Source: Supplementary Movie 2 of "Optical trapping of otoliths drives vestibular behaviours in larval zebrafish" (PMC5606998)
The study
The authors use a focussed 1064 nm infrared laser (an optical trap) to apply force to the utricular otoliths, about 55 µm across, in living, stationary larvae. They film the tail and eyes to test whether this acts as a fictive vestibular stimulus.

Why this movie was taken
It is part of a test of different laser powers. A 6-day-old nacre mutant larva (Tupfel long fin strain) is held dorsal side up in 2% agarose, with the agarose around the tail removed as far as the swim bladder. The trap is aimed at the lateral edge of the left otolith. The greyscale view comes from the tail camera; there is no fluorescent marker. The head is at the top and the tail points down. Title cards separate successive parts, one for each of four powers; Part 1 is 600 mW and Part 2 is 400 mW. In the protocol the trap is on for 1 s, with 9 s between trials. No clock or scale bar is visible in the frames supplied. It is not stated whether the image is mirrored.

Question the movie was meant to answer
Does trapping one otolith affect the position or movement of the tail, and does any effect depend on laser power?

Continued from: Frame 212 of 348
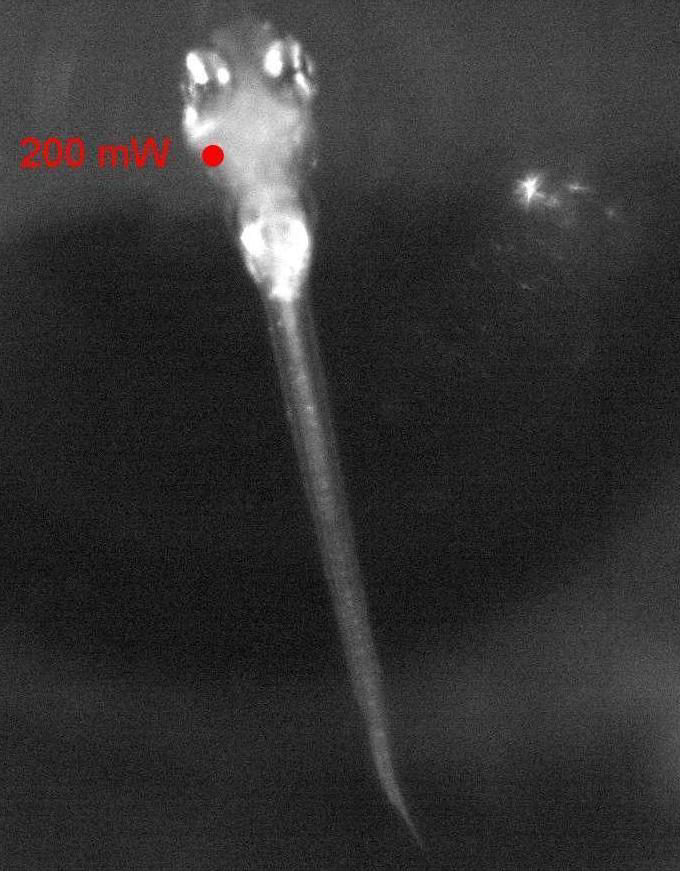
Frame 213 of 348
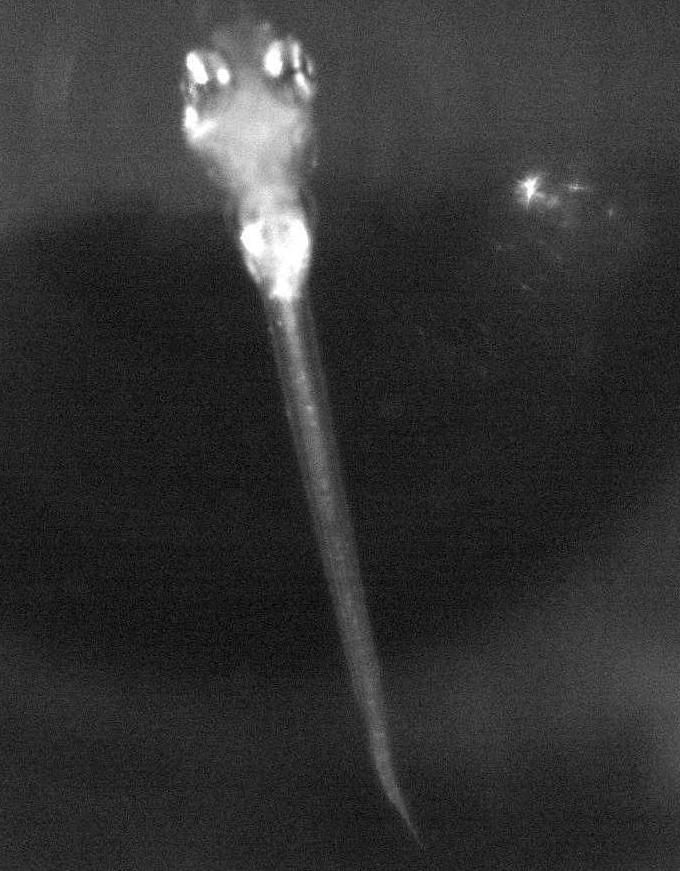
The left otolith has probably just been released, but the larva has not yet let its tail go. The 200 mW marker disappears between these two frames, while the tail keeps the same slight rightward line from swim bladder to tip hook. Right-side axial muscle is probably still holding tension: even if the stone returns quickly and the hair cells drop toward their resting signal, hindbrain and spinal activity and muscle relaxation take time to run down. The tail also had not started back just after the 400 mW trap went off.

The marker lasted 16 frames, so if the trap was on for the stated 1 s, one frame is roughly 60 ms. That is too short to expect much of the slow return seen at higher powers, and a small bend has little distance to recover. It also means that the tail beats and fin strokes at 600 and 400 mW were undersampled, so their true rate cannot be read. The steady, sharp tail and folded fins here argue against any such beats at 200 mW. The eyes and head are unchanged.

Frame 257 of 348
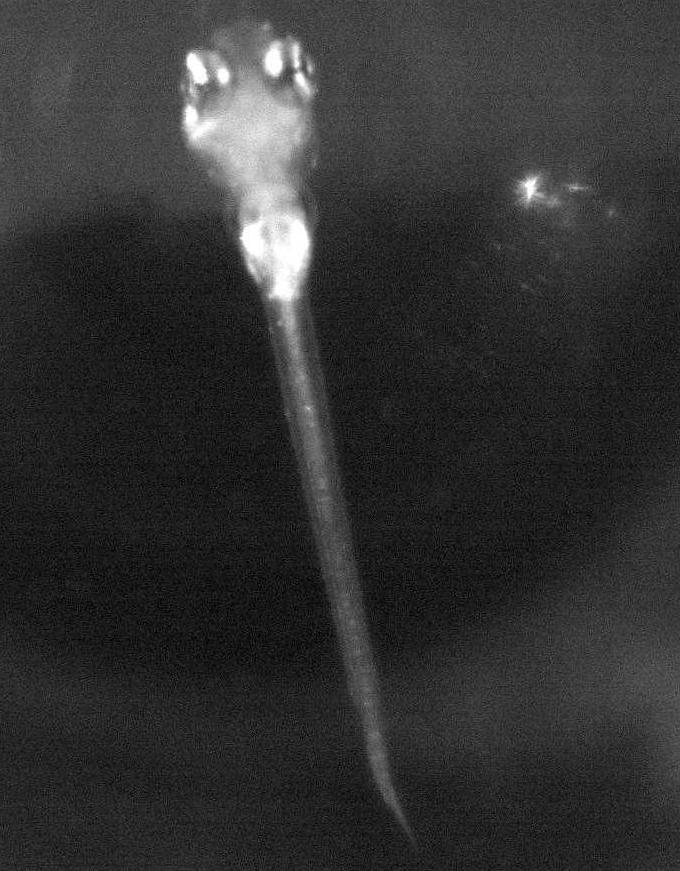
The larva is slowly giving up the small bend evoked by the 200 mW push, now that the left otolith is free. The tail drifts slightly left, mostly in the first half of the interval, and then almost stops. The shift is negligible at the swim bladder and still less than half a tail width near the tip, with no overshoot or visible beats. It starts within a few frames of release, continuing the sag begun during the push.

All three powers now show a one-way return, and here it is small because the bend was small. If 16 frames is 1 s, this interval is nearly 3 s, so even weak drive leaves a slow recovery. That makes slow circuit rundown, or viscoelastic muscle and connective tissue, likelier than an effect special to strong pushes; the movie cannot separate these. About a third of the bend still remains, much as after 400 mW, so right-side axial drive has probably fallen close to, but not quite to, its resting level. The eyes also drift part of the way back, while the head stays still.

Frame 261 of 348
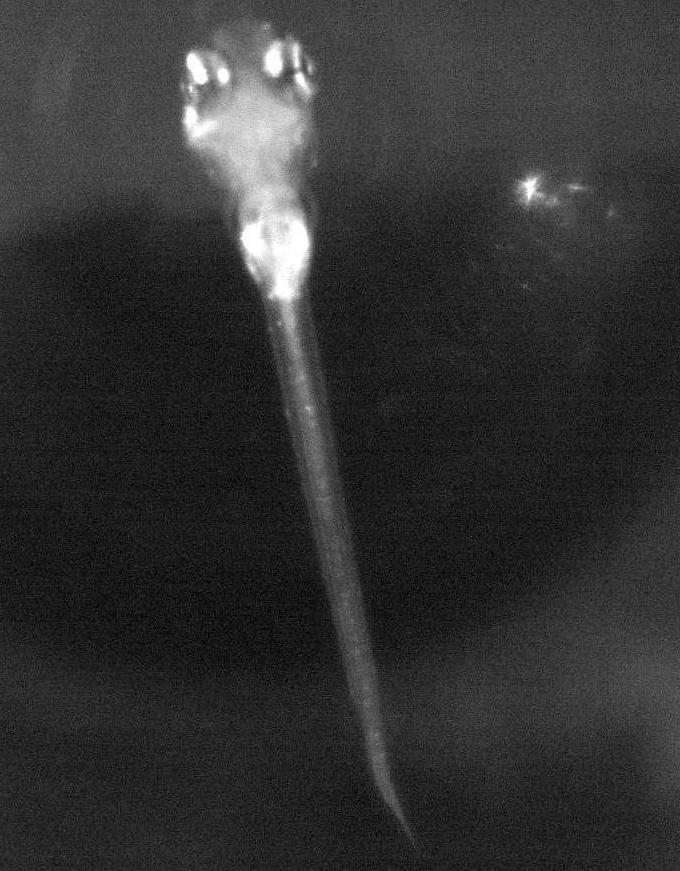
The larva is holding almost still late in its recovery from the 200 mW push. No trap marker shows, and over these four frames, about a quarter of a second if the trap was on for 1 s, the tail keeps the same line from the swim bladder to the tip hook. Any leftward creep is too small to separate from frame-to-frame flicker, and the head and eyes are equally still.

The steady line fits left and right axial muscle drive being nearly balanced, with the left utricle probably back to its gravity-set signal. The interval is too short to exclude the very slow drift seen late in the earlier recoveries. The bend has not fully gone: about a third of it remains as a slight rightward offset from the line before the push. After 400 mW the tail looked just as quiet with a similar fraction left, so this slow tail of the response is a repeatable feature.

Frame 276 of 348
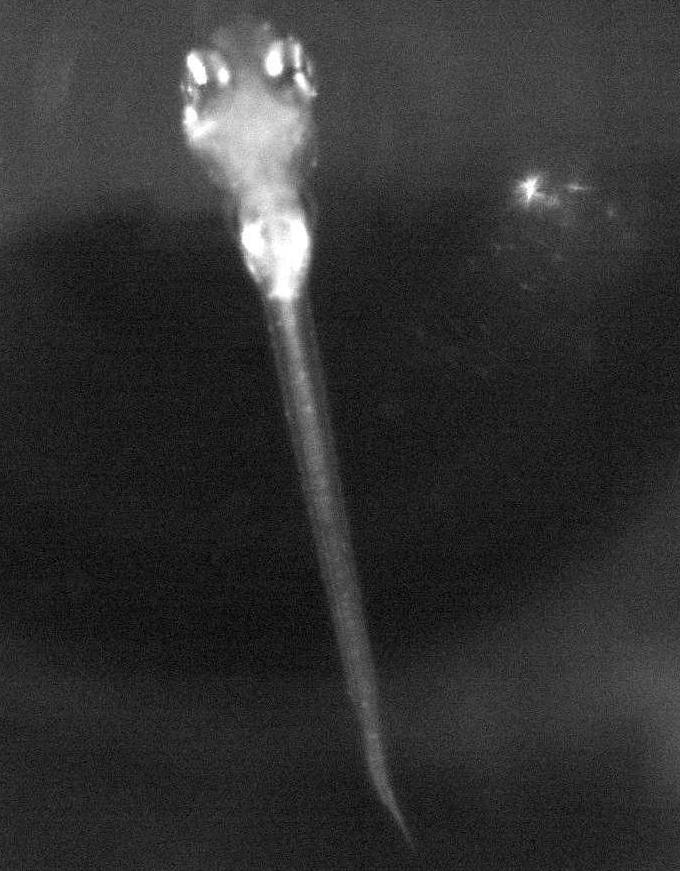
The larva is at rest before the weakest push, 100 mW, with its motor system close to balance. Since the end of the 200 mW part, the tail has moved left by a small fraction of its width, with no shift behind the swim bladder. That small step takes it back to within a hair of its line before the 200 mW push, so the last third of that bend relaxed in the gap. If the trials ran in this order, three pushes have left no lasting rightward bend, which argues against accumulating damage or heat.

The card lies over one repeated image, so stillness is shown only by its match with the single live frame after it. No trap marker shows, so both utricles are probably sending only their gravity-set signal, and the head is also still. Because the bend was already small at 200 mW, a 100 mW response may be hard to tell by eye from flicker; a missing bend would not prove that the hair cells failed to respond.

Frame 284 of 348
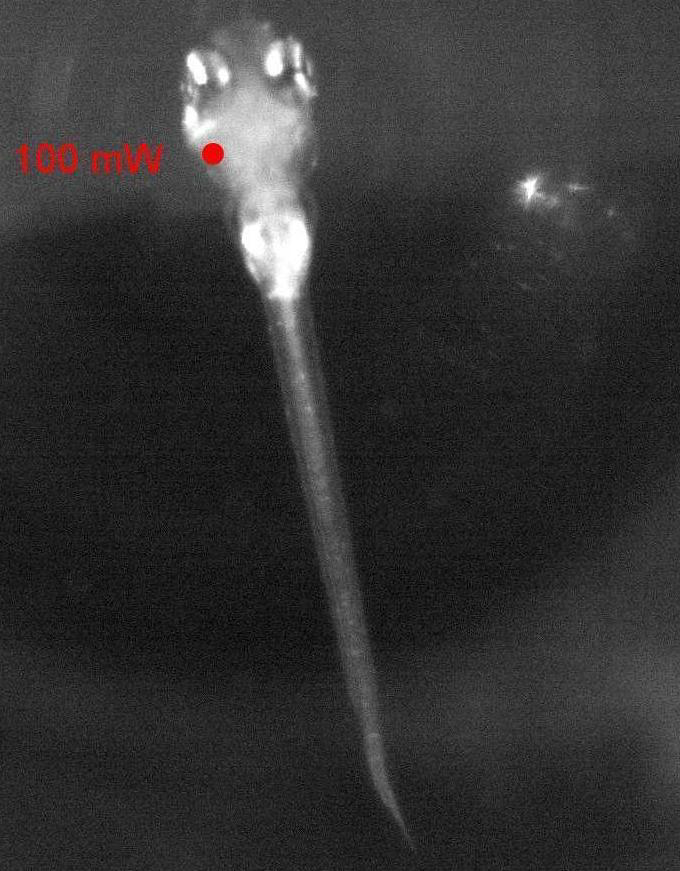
The weakest push, 100 mW, has only just begun, and the larva has not visibly responded. The tail keeps its resting line from swim bladder to tip hook until the marker appears over the left ear, and still keeps it in that first frame, with the head and eyes equally still. The quiet stretch beforehand, roughly half a second if the trap was on for 1 s at 200 mW, shows no drift or spontaneous swimming that could be mistaken for a response.

Optical force generally scales with power, so the left stone is probably now feeling about a sixth of the 600 mW force, and its hair bundles should be deflected much less. One frame, perhaps 60 ms, is too early to judge the result: the tail was also still at the onset of the 400 and 200 mW pushes. Any right-side muscle drive should show as a small rightward tip shift in the next several frames.

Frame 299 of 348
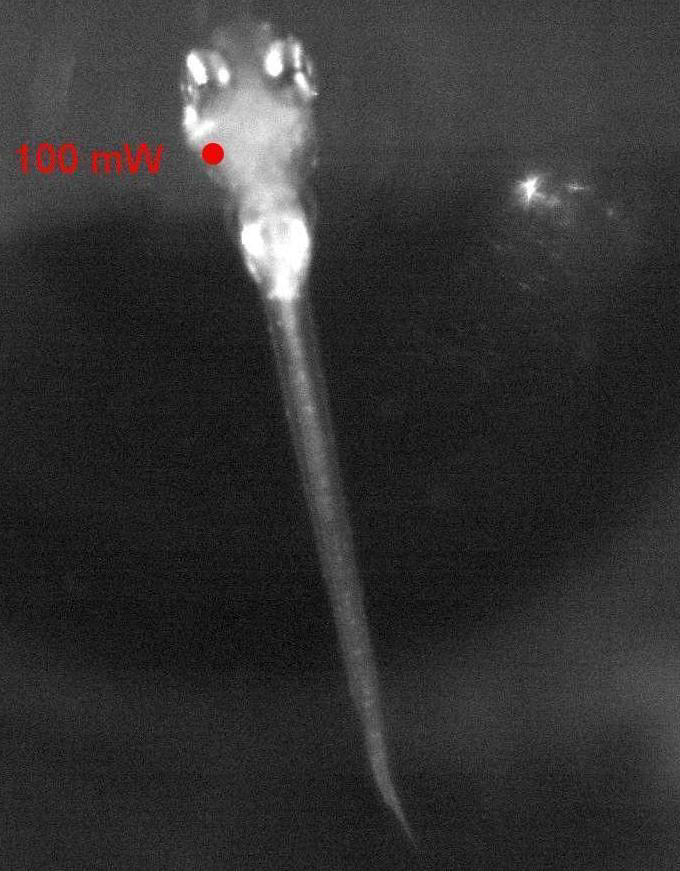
Even the 100 mW push recruits the tail, by a barely perceptible amount. From one to two frames after onset the larva shifts its tail to the right, as at the higher powers, and holds most of that shift for as long as the marker stays on. The line turns by only about a third of a degree, some three times less than at 200 mW. The shift grows from almost nothing behind the swim bladder to about a fifth of a tail width near the tip, so it is a shallow bend of the tail and not movement of the whole fish. It is easily lost to the eye, but is about ten times the scatter of the resting line.

The left stone is probably displaced little, yet its hair cells still bring a few right-side motor units, perhaps slow ones, above threshold. The pectoral fins stay folded and no tail beats appear. No eye movement stands clear of the noise, though a proportionally small one would be hidden.

The result extends the power-dependent response, but weaker heating would predict the same. If the trials ran in this order, habituation could also contribute, and one trial per power cannot separate these.

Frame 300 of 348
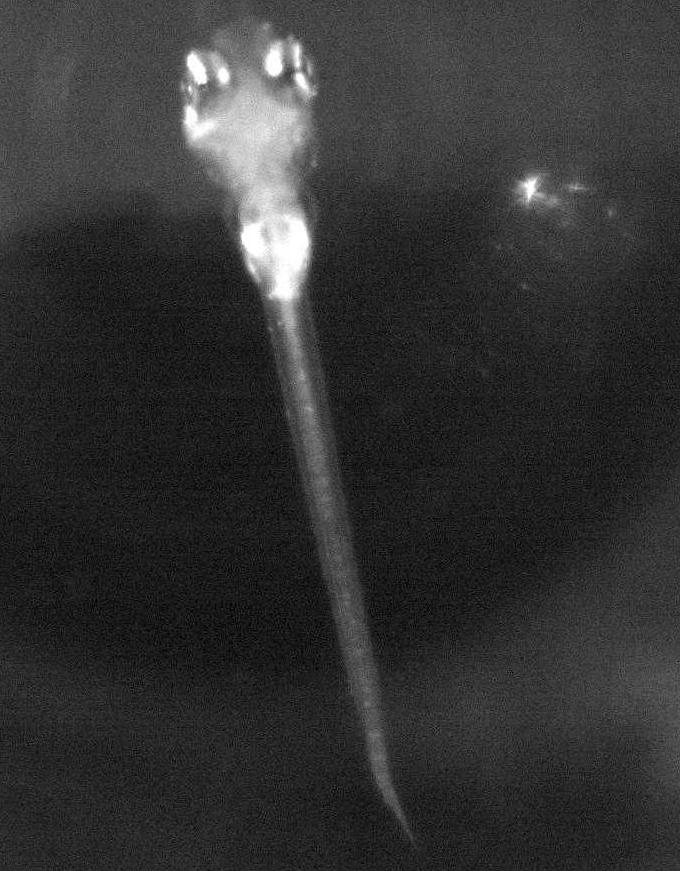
The trap has probably just released the left otolith, and the larva has not yet let go of its tiny rightward bend. The marker disappears between these two frames after 16 frames on, as long as at 200 mW, so a shorter push does not explain the smaller response. The tail keeps nearly the same line from swim bladder to tip hook, still slightly right of rest, and the head and eyes are equally still.

This repeats the brief hold just after release at 400 and 200 mW, here with a bend of only about a third of a degree. Right-side axial muscle is probably still carrying slightly more than its resting tone. As the stone settles back, the hair cells' signal should change again, and an off-response could still follow; one frame, perhaps 60 ms, is too short to exclude it. A slow leftward return, like those after the stronger pushes, would confirm that this small offset was evoked and not drift.

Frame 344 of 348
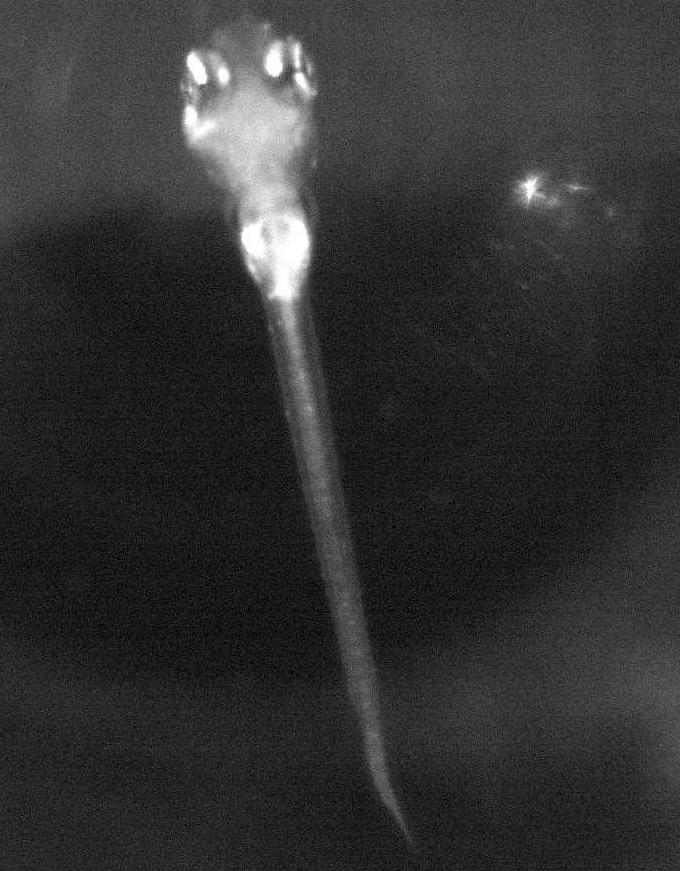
The larva slowly gives up the tiny bend left by the 100 mW push over nearly 3 s, if 16 frames is 1 s. The tail creeps left, fastest at first, until most of the shift is gone and its line is close to rest. The movement is largest toward the tip and negligible at the swim bladder. The head and eyes are still, and there is no off-response.

This one-way return has the same form as those after the stronger pushes, scaled down. It shows that the small offset was a real, reversible response tied to the trap and not drift, so right-side motor drive probably did rise slightly and then ran down.

Across the four trials, rightward bends of roughly 8, 4, 1 and 0.3 degrees follow 600, 400, 200 and 100 mW, so no threshold is reached in this larva. The bend grows more steeply than power, about 23-fold for a sixfold rise. Hair-cell transduction, motor-unit recruitment or the added swim at high power could each steepen it. Graded otolith force fits this, but heating, trial order and single trials remain unresolved.

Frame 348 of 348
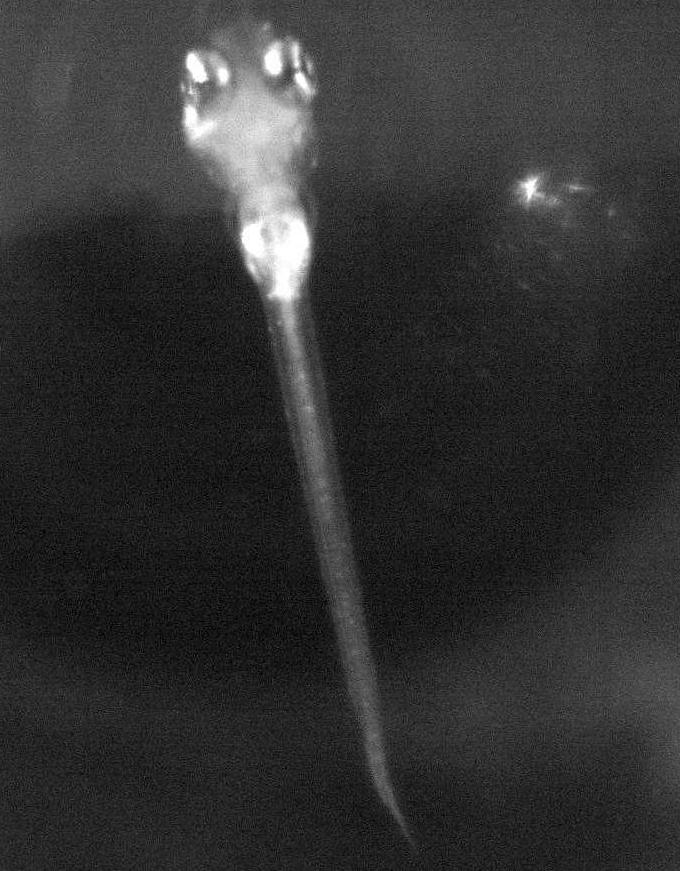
The larva ends the movie practically at rest, with no late reaction to the 100 mW push. Over these last four frames, about a quarter of a second if 16 frames is 1 s, the tail keeps the same line from swim bladder to tip hook, within a whisker of where it lay before the push. The head, eyes and folded pectoral fins beside the swim bladder are also still, and no trap marker shows. Left and right axial muscle drive is therefore probably balanced, with both utricles sending only their gravity-set signal.

This short stretch adds little to the last note, except that the quiet lasts to the end of the recording. The lowest power that moves the tail lies below 100 mW or was not tested here, and neurons may respond to weaker pushes still, which would need recordings of neural or muscle activity to show. Separating otolith force from heating needs the same power where it does not push the stone sideways. In a companion movie from the same study, a 600 mW trap at an otolith's centre leaves the tail still while one at its lateral edge bends it, which favours force over heating.

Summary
The utricular otoliths load hair cells that report tilt and acceleration. From other work, roll tilt drives a body bend through the tangential nucleus, midbrain reticulospinal neurons and trunk muscle near the swim bladder (PMC10006170). Here, a laser aimed at the left otolith stands in for head movement. At rest, the larva holds a steady, slightly leaning tail (frames 1–23). At 600 mW (trap on 24–39), the tail swings right, away from the trapped ear, by roughly 8 degrees, with a short bout of tail beats and alternating pectoral fin strokes. At 400 mW (110–125), one weak swim cycle precedes a held bend of about 4 degrees. At 200 mW (197–212), a bend of about 1 degree appears without swimming, peaks early and sags slightly. At 100 mW (284–299), a tiny bend of about 0.3 degrees still appears and unwinds. Both eyes also rotate and hold at 600 and 400 mW, and slightly at 200 mW. If the 16-frame push lasts 1 s, recovery takes seconds; up to a third of the bend remains when each part ends, and it is gone by the next.

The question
Trapping the left otolith does move the tail, and the effect depends on power. Rightward bends begin within one or two frames of trap-on at all four powers (24–26, 110–112, 197–199, 284–286) and shrink steeply with power, about 23-fold for a sixfold fall. No threshold is reached. The quiet tail before each trap-on and the slow return afterwards tie the bends to the laser. One trial per power in one larva leaves trial order and variability open. This movie alone does not separate otolith force from heating. In a companion movie, however, a 600 mW trap at an otolith's centre leaves the tail still while the lateral edge bends it, which favours force. "Right" assumes the image is not mirrored.

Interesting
1. Swimming joins the bend only at high power. Pectoral fins open alternately, each against the tail's swing, at 600 mW (25–33) and briefly at 400 mW (113–114), but stay folded at 200 and 100 mW. A graded postural bend may thus have a lower threshold than the swim circuit. Confidence is moderate; faster filming over repeated, randomised powers would test it.

2. The bend unwinds over seconds after trap-off, one way and without overshoot (41–87, 128–174, 213–261, 300–344). The eyes also return only part-way by the end of the 600, 400 and 200 mW parts. A slow return shared by eyes and tail suggests persistent activity in the ear or hindbrain, though tissue recoil may add to it. The slow return is clear, its cause is not; vestibular and motor nerve recordings after trap-off would separate these.

3. The bend grows more steeply than laser power. Hair-cell transduction, successive recruitment of slow then fast motor units, or the added swim drive could each do this. Confidence in the steepness is moderate, in any cause low; calcium imaging of hair cells and motor neurons across powers would show where it arises.

